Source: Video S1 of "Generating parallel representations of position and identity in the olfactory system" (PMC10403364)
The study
The authors use connectomics, two-photon calcium imaging and behaviour to examine how adult Drosophila melanogaster process the male pheromone cis-vaccenyl acetate (cVA). Or67d sensory neurons, which respond to cVA, contact DA1 lateral projection neurons (lPNs) in the DA1 glomerulus of each antennal lobe.

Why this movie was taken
It shows the setup and analysis for imaging with a natural, freely moving stimulus. Left: infrared camera view of a fixed virgin female (receiver; R and L mark her sides) and a wild-type Canton-S male walking in a circular arena (8.3 mm wide, 1.5 mm deep). Top right: two-photon GCaMP6f signal in DA1 lPNs (dendrites in the glomerulus), right and left sides split by a dashed line; warmer colours appear to mean brighter signal (no colour bar). Bottom right: summed R+L ΔF/F (orange) and distance from male abdomen to female antennae (grey, mm, axis inverted so nearer is higher), against time to about 108 s. Camera 30 frames/s, calcium about 7 Hz; playback speed not stated.

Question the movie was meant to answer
How, if at all, does the calcium signal on each side relate to the male's position over time?

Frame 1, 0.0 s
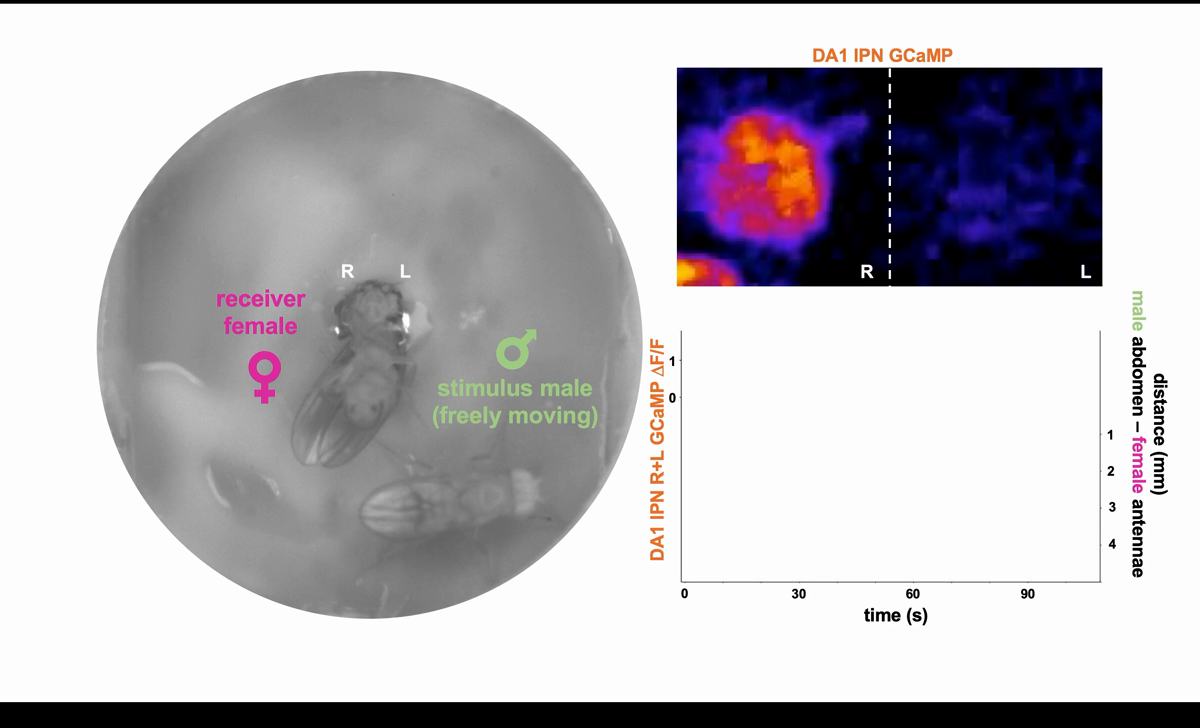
The female's DA1 pathway is set up to detect a male at close range. Males make cVA in the ejaculatory bulb, and because it is not very volatile, a walking male's abdomen acts as a small moving odour source. In her antennae, cVA activates Or67d sensory neurons, whose axons drive DA1 lPN dendrites in the glomerulus of each antennal lobe; the lPNs carry the signal on to the lateral horn and mushroom body calyx. Fly sensory neurons generally project to both lobes and excite same-side projection neurons 30-50% more strongly (PMC6629933), but in female DA1 earlier work found either antenna about equally effective (PMC12537010), so whether a nearby source makes a left-right difference here is open. GCaMP6f reports calcium in the dendrites, letting the experiment test whether each side follows the male's position.

At the start, the male is behind the fixed female with his head pointing away, and his abdomen is roughly 3 to 3.5 mm from her antennae, judging by the arena width. Her right DA1 dendrites are already bright and fill the glomerulus, while the left are barely above background. The bright patch lateral to the right glomerulus is probably lPN cell bodies. This asymmetry could mean right-sided activity, perhaps from an earlier approach, but also unequal GCaMP expression or focal plane. With both traces still empty, one frame cannot separate these.

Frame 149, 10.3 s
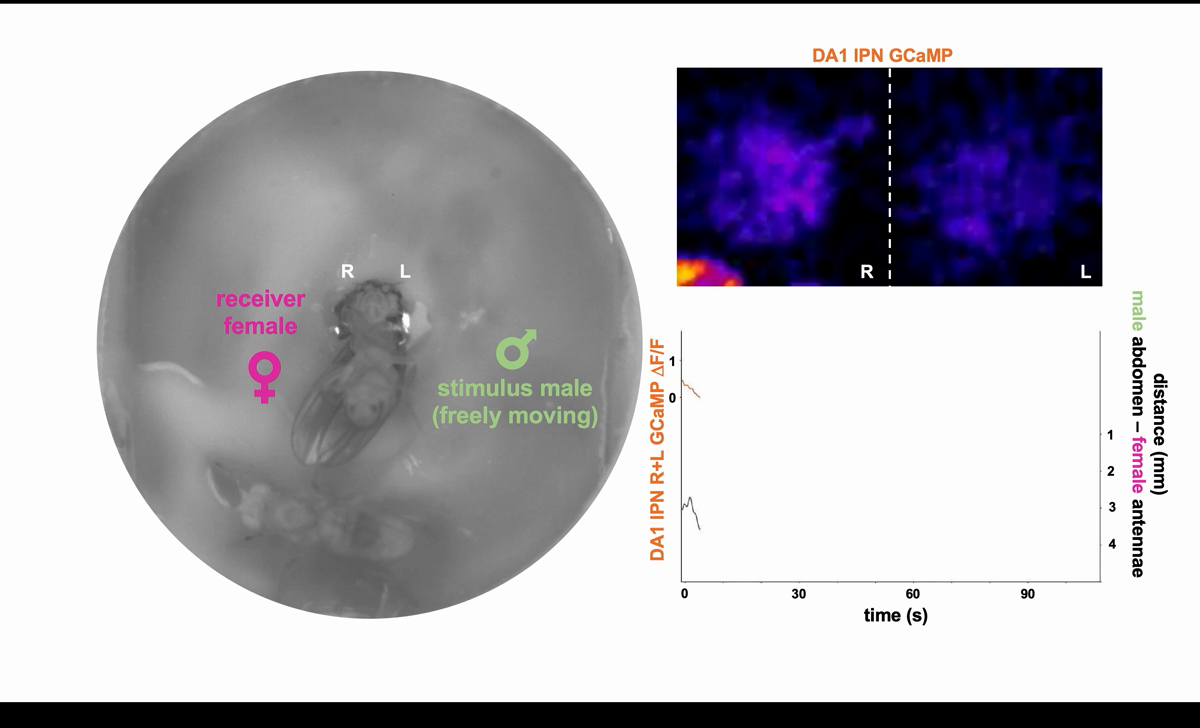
The female's right DA1 lPNs are shutting down after earlier excitation. Over about 5 s on the plot's clock (the opening seconds were a held frame), dendritic calcium falls with some flicker and summed ΔF/F drops from about 0.4 to near 0. The adjacent putative cell bodies stay bright, arguing against bleaching or focal drift. So the starting asymmetry was largely right-sided activity, not unequal expression. GCaMP6f usually decays in under a second, so this slow decline probably reflects lingering cVA or slowly declining sensory drive, perhaps from an approach before the movie.

The male walks up her left side, then ends behind her; his abdomen starts about 3 mm away, comes to 2.8 mm, then retreats to 3.6 mm. The summed signal keeps falling throughout, so that modest approach produces no clear rise. The left dendrites become faintly visible only at the end, possibly a weak, delayed response to his passage, but still near noise.

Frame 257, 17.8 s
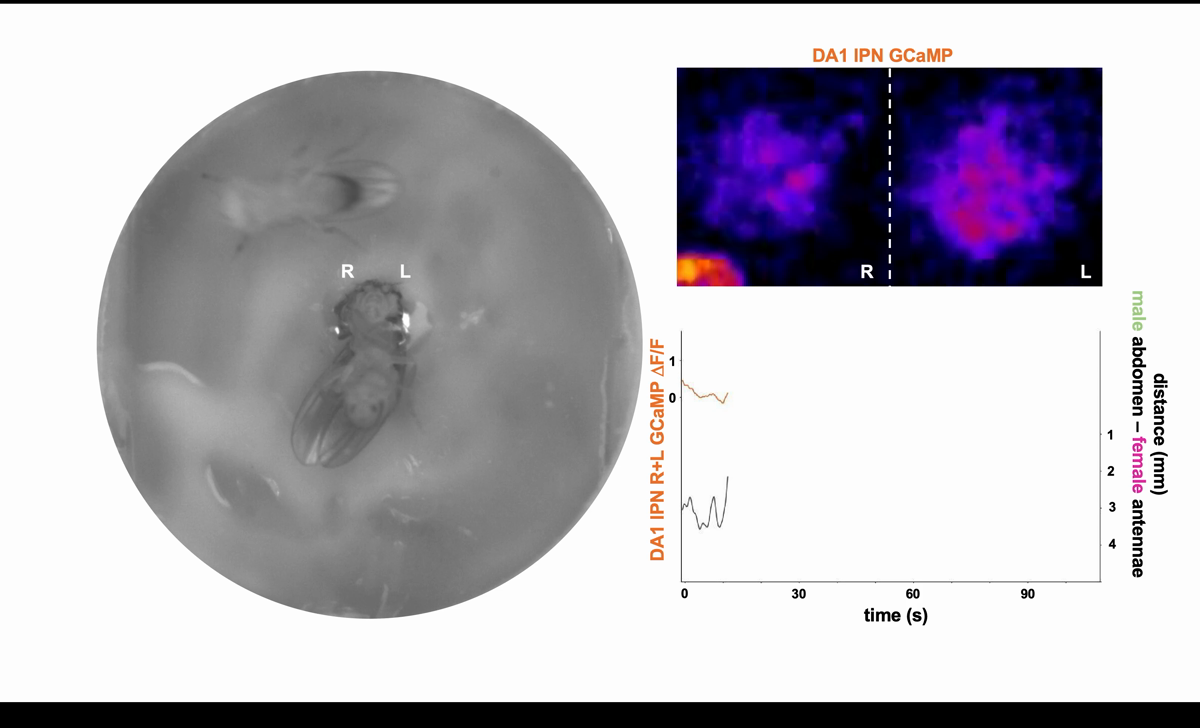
The left DA1 lPNs are now being recruited, reversing the balance between the two antennal lobes. The male swings behind the female, walks along her left side and crosses ahead of her, his abdomen trailing on the left before reaching the front, about 2.1 mm from her antennae. Left dendritic calcium rises only in this last stretch and overtakes the right, which brightens weakly at the end. This fits cVA reaching the left antenna first or more strongly and exciting the same-side lobe more, though one pass cannot prove it.

Distance alone predicts less: coming to 2.8 mm behind her gave only a slight summed bump. Her body may shield the antennae, or the cVA may be too dilute there. Summed ΔF/F dips to about −0.1, then turns up only to about 0.1, so adding both sides hides much of the switch.

The faint left glow at 10.3 s soon faded, so it was probably noise. The left side's later brightness confirms it has a working sensor.

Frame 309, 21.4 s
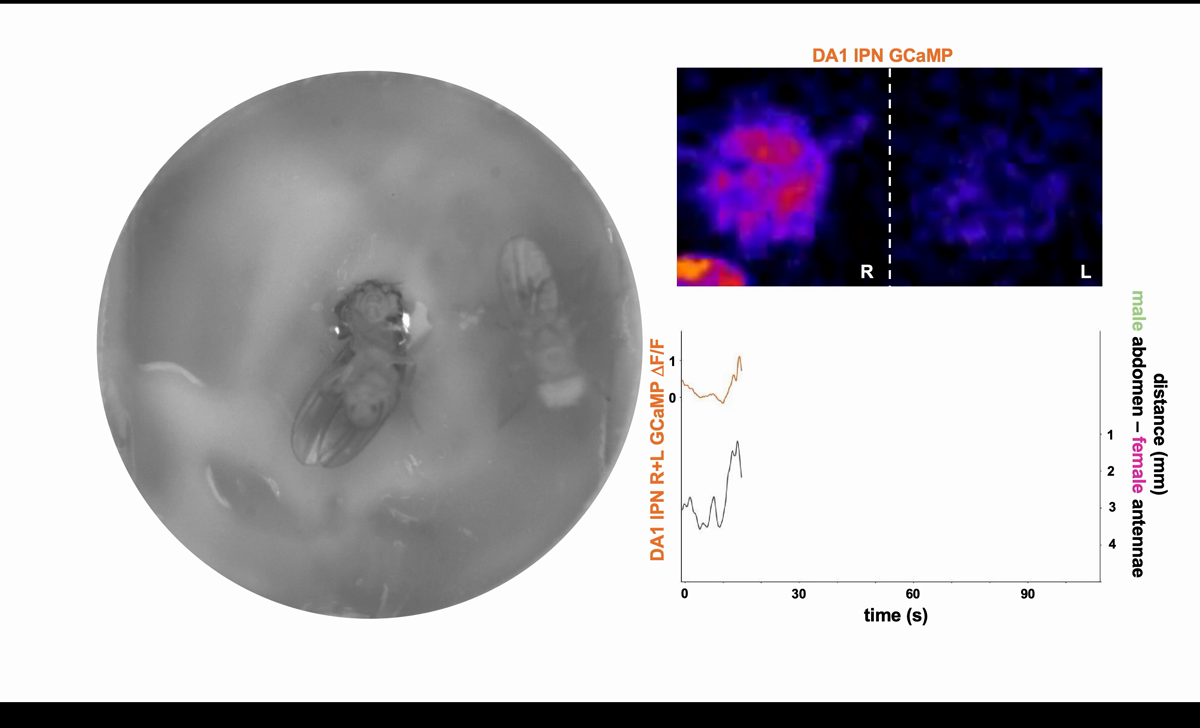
The female's DA1 lPNs now give their strongest response so far, and it passes from her right lobe to her left as the male turns and crosses just ahead of her. His cVA-bearing abdomen presumably delivers more pheromone to each antenna in turn. With his abdomen front-right, right dendrites brighten to a first peak while left ones fade, then flare much more strongly as he swings round ahead of her. Left dendrites join about 0.4 s later, and for another half second they are the brighter side while the right declines and his abdomen moves across to front-left. Summed ΔF/F shows the two right-led steps, climbing to about 1.1 while his abdomen closes, also in two steps, to about 1.2 mm, but hides the change of side. The order fits a bias toward the lobe on his abdomen's side.

His exit along her left does not fit. The left dendrites drop to near background within about a second, yet the right stay moderately bright, although about 2.1 mm accompanied a left-biased response earlier. Lingering cVA near the right antenna, uneven odour transport or local inhibition could explain this, but frame-to-frame fluctuations are large. The left's quick fall supports the view that the sensor did not cause the slow opening decline.

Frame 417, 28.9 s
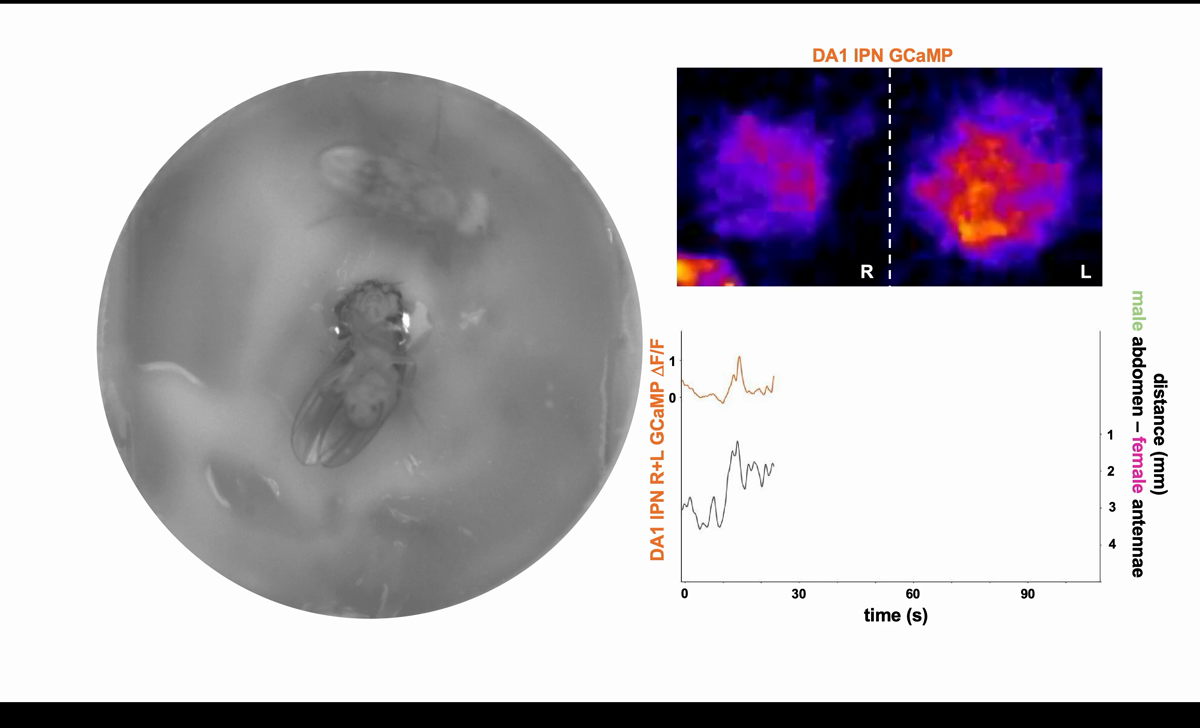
The female's DA1 lPNs settle after the big response, then give a short right-only burst and, at the end, a quick handover from right to left. Summed ΔF/F falls within about 2-3 s to roughly 0.1-0.3, as expected if cVA drive to both antennae has dropped; the right dendrites keep more glow than the left while the male circles at 1.8-2.4 mm. About 2 s before the end he pivots beside her on the right and swings his abdomen toward her head. Right dendritic calcium roughly doubles for about half a second while the left stays at background, as a same-side bias predicts, and the sum shows only a small bump to about 0.3.

He then walks across ahead of her. Right dendrites flare first, with his abdomen front-right, and within about 0.2 s they fade while the left light up across the whole glomerulus; the sum reaches about 0.55. The order matches his crossing, but the left peaks while his abdomen is still just right of her midline. Air movement could carry cVA ahead of him, though the calcium and arena views may also be misaligned by a fraction of a second.

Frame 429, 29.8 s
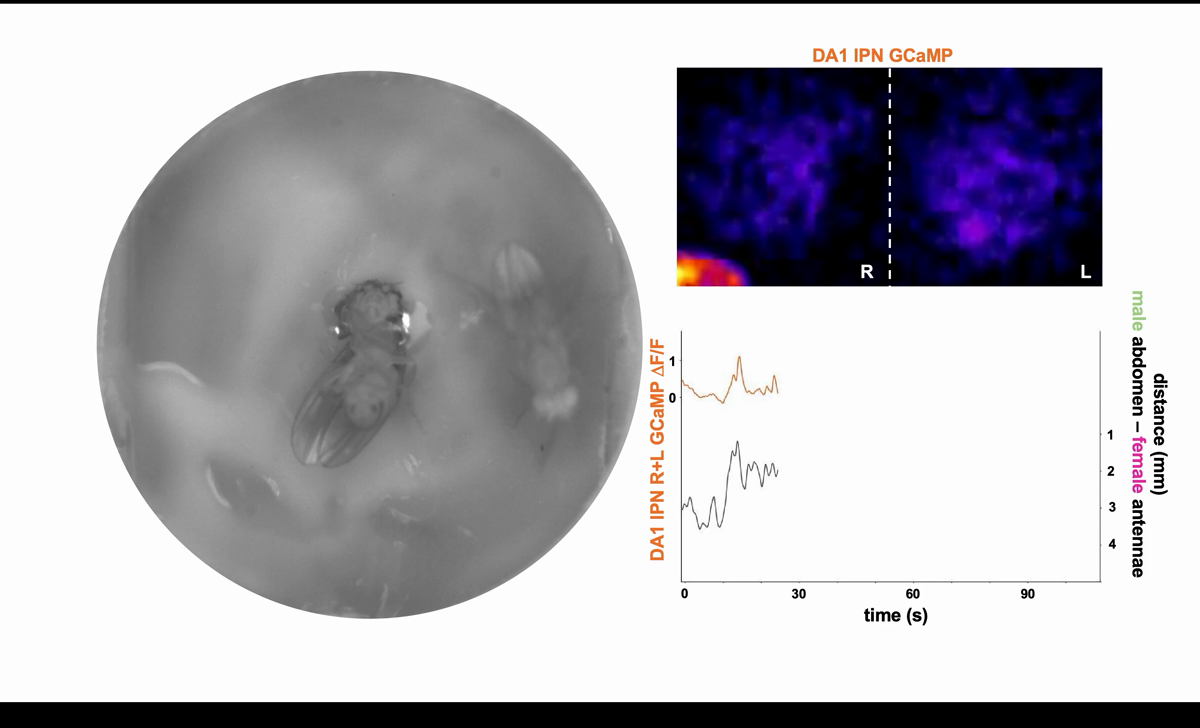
The drive to the female's left DA1 lPNs has switched off, so this response was a brief burst. Left dendritic calcium stays high briefly, then falls to just above background within about 0.8 s, and summed ΔF/F drops from about 0.55 to 0.2. This is close to GCaMP6f's own decay, suggesting a rapid loss of sensory drive, unlike the slow opening decline.

The male walks from ahead of her down her left side, his abdomen trailing front-left and only slightly farther away (about 1.8 to 2.1 mm). A same-side bias alone would predict sustained left activity. The left antenna may have met a short puff of cVA, perhaps stirred by his turn; sensory adaptation or GABAergic inhibition from local neurons could also shorten the response.

The right dendrites dim to about the level of the left while the adjacent putative cell bodies stay bright. Some of the right-sided glow of the preceding seconds was therefore weak activity rather than baseline fluorescence.

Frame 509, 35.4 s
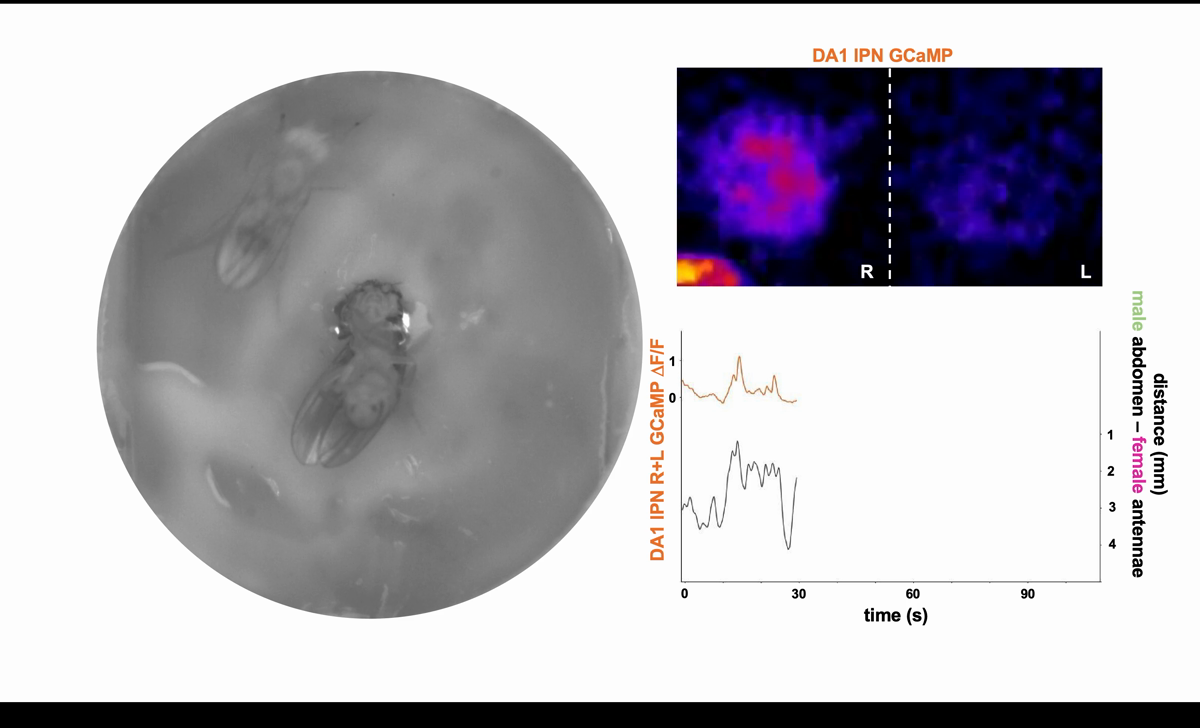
The female's DA1 lPNs fall back toward baseline as the male walks away, then the right side probably begins a new response as he returns. He passes down her left side, along the wall behind her and up her right side; his abdomen retreats to about 4.1 mm, the farthest so far. Summed ΔF/F slips from about 0.1 to −0.1 and stays there, consistent with little cVA reaching either antenna.

In the last second his trailing abdomen closes to about 2.2 mm, front-right. Right dendrites brighten across the glomerulus while left ones stay dim, matching a bias toward the lobe on his side and mirroring the earlier left-sided pass. The sum has barely turned up, perhaps because the trace is smoothed and drawn in steps, so this start needs confirmation.

The right glomerulus stays faintly visible, with some flicker, even with the male about 4 mm away. It probably has a slightly higher resting fluorescence than the left, but well below the glow of the busy seconds earlier.

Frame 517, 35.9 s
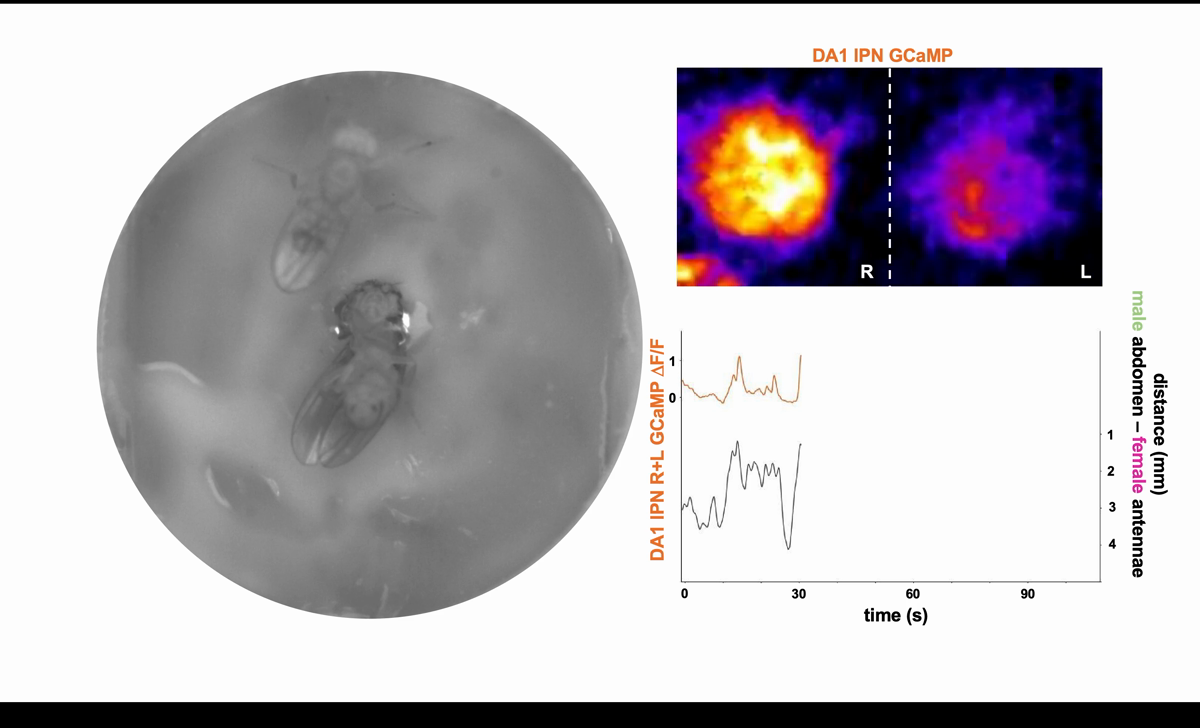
The female's right DA1 lPNs go from weakly to strongly active within about half a second, and the left ones join late. This confirms the right-sided onset I flagged as provisional. The male turns ahead and to her right, swinging his abdomen toward her head, and its distance falls from about 2.2 to 1.3 mm. Right dendrites brighten first; left ones stay at background until the abdomen comes closest, then light up more weakly. The adjacent putative cell bodies do not brighten, so this is not a general intensity change.

The sequence suggests that cVA reached the right antenna first, then probably the left. Crossed Or67d input should recruit both lobes almost together: a 30-50% same-side advantage, as reported for other glomeruli (PMC6629933), would leave a clear left response, yet none shows during the first strong right frames. The left lobe may have been held down by inhibition, or weak drive there may fall below what this image can show.

Summed ΔF/F jumps from about −0.1 to about 1.0, close to the earlier peak at a similar distance. The trace is both stepped and smoothed, which explains why it was flat when the right side began to brighten.

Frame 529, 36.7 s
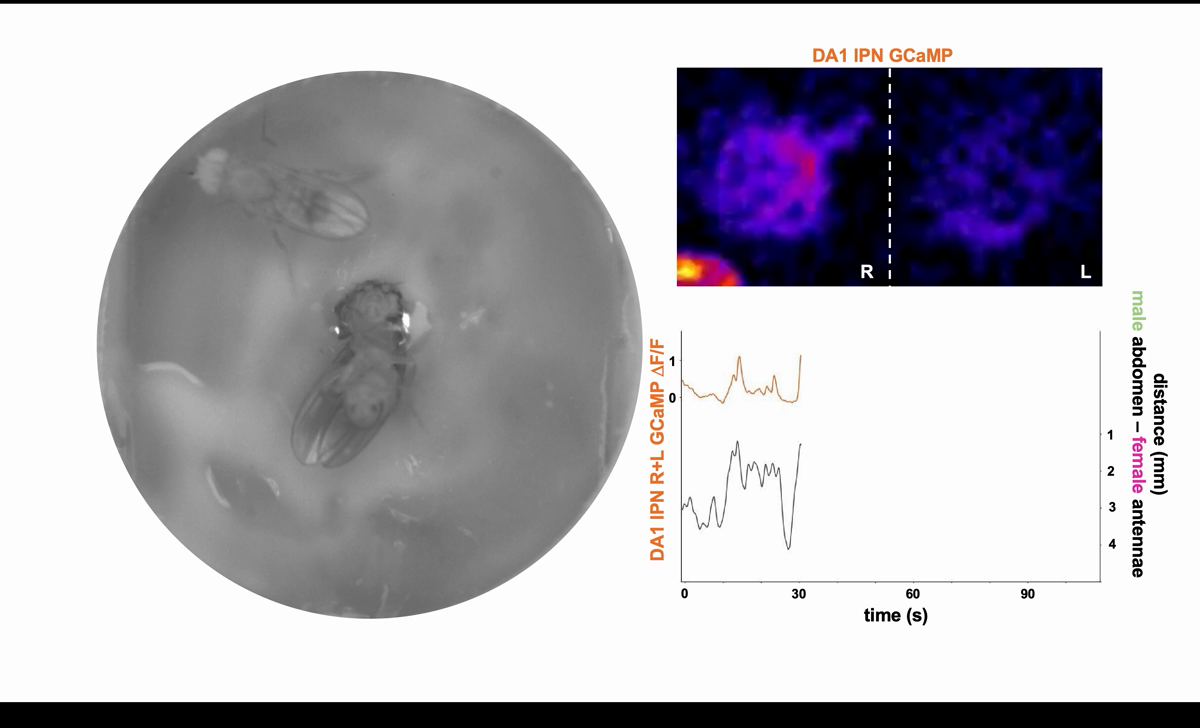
The female's DA1 lPNs lose their drive on both sides while the male still appears very close. Calcium in the right dendrites holds near its maximum briefly, falls partway, then drops to a dim glow by about half a second later; the weaker left response fades to near background over the same time. The adjacent putative cell bodies stay bright. This is about as fast as GCaMP6f can report, so excitation probably stopped abruptly.

The decline begins while the male pivots with his abdomen tip almost at the front of her head. Even after he steps away it remains roughly 1.5 mm off by my estimate (the plot has not updated), nearer than when the right side began to fire. Close range thus triggered a response without sustaining it in these views. The joint fall could reflect a brief cVA pulse carried by his turn, sensory adaptation or GABAergic local-neuron inhibition. A timing error of a few tenths of a second between the calcium and arena views would also make the fall look premature, so the order of events here is uncertain.

